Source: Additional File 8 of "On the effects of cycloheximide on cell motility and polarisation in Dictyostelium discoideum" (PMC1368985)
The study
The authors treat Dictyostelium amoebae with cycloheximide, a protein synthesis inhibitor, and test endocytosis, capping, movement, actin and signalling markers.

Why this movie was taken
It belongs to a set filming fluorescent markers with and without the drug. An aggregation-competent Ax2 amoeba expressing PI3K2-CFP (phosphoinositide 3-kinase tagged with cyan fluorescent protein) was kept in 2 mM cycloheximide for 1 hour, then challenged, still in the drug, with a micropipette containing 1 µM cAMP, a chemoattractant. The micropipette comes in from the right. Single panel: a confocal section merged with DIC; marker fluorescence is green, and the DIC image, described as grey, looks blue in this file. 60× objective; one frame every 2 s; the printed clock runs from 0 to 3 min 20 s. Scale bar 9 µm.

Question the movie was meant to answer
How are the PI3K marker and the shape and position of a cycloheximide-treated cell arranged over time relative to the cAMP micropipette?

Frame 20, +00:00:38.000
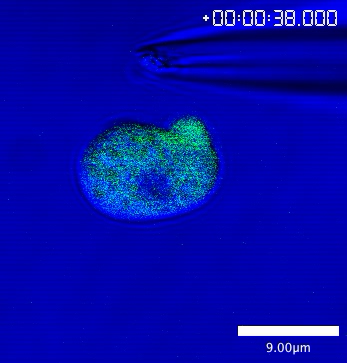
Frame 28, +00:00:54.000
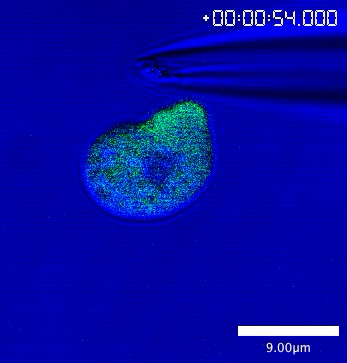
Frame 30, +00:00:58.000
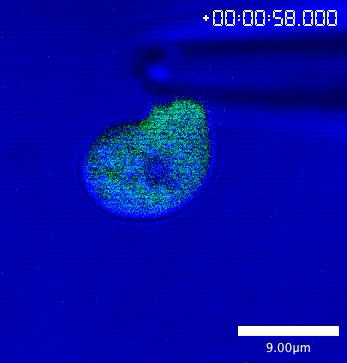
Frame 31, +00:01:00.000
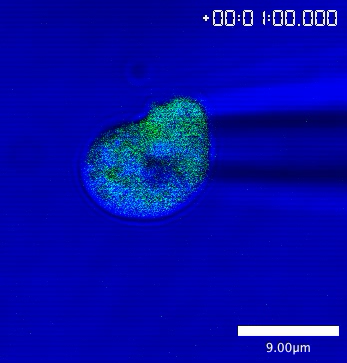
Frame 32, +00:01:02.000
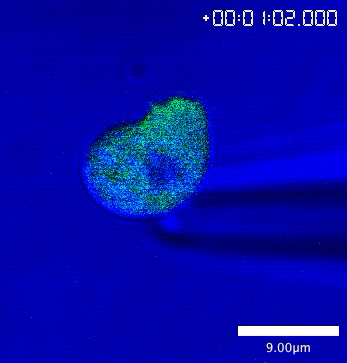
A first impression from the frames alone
The old front loses its PI3K before the new front gains it, so the cell passes through a gap with almost no marked front. Seen: the first front's band is gone by about 20 s and the new site brightens at 22-24 s. The lobe reaches cytoplasmic level by about 70 s and the crescent appears at 76 s. The bulge loses its marker after about 112 s and the opposite edge rises at 114 s. The cap fades by about 154 s and the new crescent is clear at 160-162 s. The last front patch disperses by 192 s and the flank patch appears at 196-198 s. The order repeats five times, although in two cases the gap is only about one frame. Inference: the old front is not outcompeted by a new one drawing on the same PI3K pool. It may instead switch off from loss of local stimulus, adaptation or a global inhibitor, and the new site ignites only afterwards. The background and the notes treat these turns singly and do not explain the shared order. Whether cycloheximide lengthens the gap is unknown.

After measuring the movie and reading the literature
Old front often fades before the new forms
When a needle leaking a chemical lure was moved around one drug-treated amoeba, the marker of the old front faded before the new front lit up in most turns, but it left a clear stretch with no marked front in only two of five, probably because the lure was away from the cell for several seconds and the new side took about ten seconds to respond.

What cannot be tested comes first. Local cAMP was not imaged, no movie keeps the pipette still as a control, and there is one cell per condition. The cause of front loss, and any effect of cycloheximide on timing, therefore stay open.

A chemotaxing amoeba marks the side facing the attractant with PI3K. Does the old mark get drawn off by the new one, or leave on its own? In this cell it leaves before a visible replacement in two of five turns. Fitted half-loss and half-gain are 60 and 76 s in turn 2, and 147 and 159 s in turn 4. Between them the strongest cortical sector is near its floor (0.16-0.23, against 0.5-0.8 in formed fronts). Turn 5 has the same order, 189 then 194-197 s, but residual old signal remains and the first new patch adjoins it. Turn 3 is unresolved: the old bulge holds a plateau and drops only as the new cap rises. In turn 1 the band was already fading before the pipette moved, and the new front grew next to it. "Five times, through a gap" is therefore too strong.

The idea that the old front need not be outcompeted is supported for turns 2 and 4 only. One confocal section was filmed, so a front elsewhere is not excluded. Turn 3 would fit competition.

A dedicated off-then-on rule is not needed. The experimenter lifts the pipette, carries it round for about 6-10 s in turns 2-5, and lowers it elsewhere. New fronts rise 6-10 s after it is near. Old fronts reach half-loss 3-8 s after removal in turns 2, 4 and 5. Transit plus latency gives the gap. Against this as the whole story, the old front dips one frame before visible removal in turns 2, 3 and 4, and clearly earlier in turn 1. Adaptation or uneven release must contribute.

Other movies show gaps at some turns only: 5 of 7 in the untreated PI3K cell (S9), about 2 of 7 for CRAC with drug (S6) and about 2 of 5 without (S7), by front index rather than fitted times. A gap can thus occur without the drug, and is not obligatory.

The passages read in the source report localisation towards the pipette, and Figure 3 shows only formed fronts. The nearest paper opened shows Ras leading-edge signal disappearing without reversal as cAMP falls (PMC4272253). What remains is a set of off/on times for one cell: an ordinary result of moving a local stimulus around a responsive cell.

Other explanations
1. Adaptation or a global inhibitor switching the front off on its own (main driver about 25%; contributor more likely than not): for, early fading in turn 1 and one-frame dips in turns 2-4; against, fronts persist while the pipette stays (for example about 76-94 s and 160-182 s), and turn 5 falls only after removal. Needs a stationary pipette or a Ras-GTP reporter; not available.
2. Competition for a limiting PI3K pool as main cause (about 5%): against, loss with no new front visible in turns 2 and 4, and thresholded front excess of about 0-5% of signal; for, in turn 3 the remnant drops as the new cap rises. A front outside the confocal section is not excluded. The r = -0.78 in a check fits depletion but is partly circular.
3. Obligatory old-off before new-on interlock (about 3%): against, residual old signal at new onset in turns 3 and 5, and sliding or overlapping CRAC fronts in S6 and S7 (not fitted).
4. Focus, bleaching or display artefact (about 2%): changes are local and reversible while nuclear void and cytoplasm remain visible.

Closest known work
PMC4272253 (opened, passages) is nearest: Ras-GTP reporter in microfluidic cAMP waves; membrane reporter returns to pre-stimulus level without reversing in a falling gradient, and reverses in slow waves; modelled by an incoherent feedforward circuit. Same: front signal is lost as the stimulus declines, without a replacement front. Differs: Ras not PI3K2, waves not a relocated pipette, no cycloheximide. PMC4859573 (opened, passages): model in which strong gradient reversal flips Ras within 100 s; theory. PMC1368985 (opened): source; no kinetics. PMC6432713 and PMC6203803: abstracts only; Ras excitability driving PIP3, and PIP3-PTEN mutual inhibition. Left as new: off/on times for PI3K2-CFP in one cycloheximide-treated cell. Earlier reversal studies I recall were not found in the searches, so absence from print is not established.

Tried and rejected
Sigmoid fit for the old front in turn 1 failed (t50 -154 s). Automatic pipette-motion timing missed turns 1 and 5 and several S9 moves; visible frames were used instead. S6 near 36 s and S7 near 84 s were excluded because index collapses there coincide with pipette passage or segmentation loss. No half-time fits were made for S9, S6 or S7, so gap length with and without drug was not compared. Cytoplasm/front correlation rejected as partly circular. S2 viewed only. S3, S4 and S5 not opened.

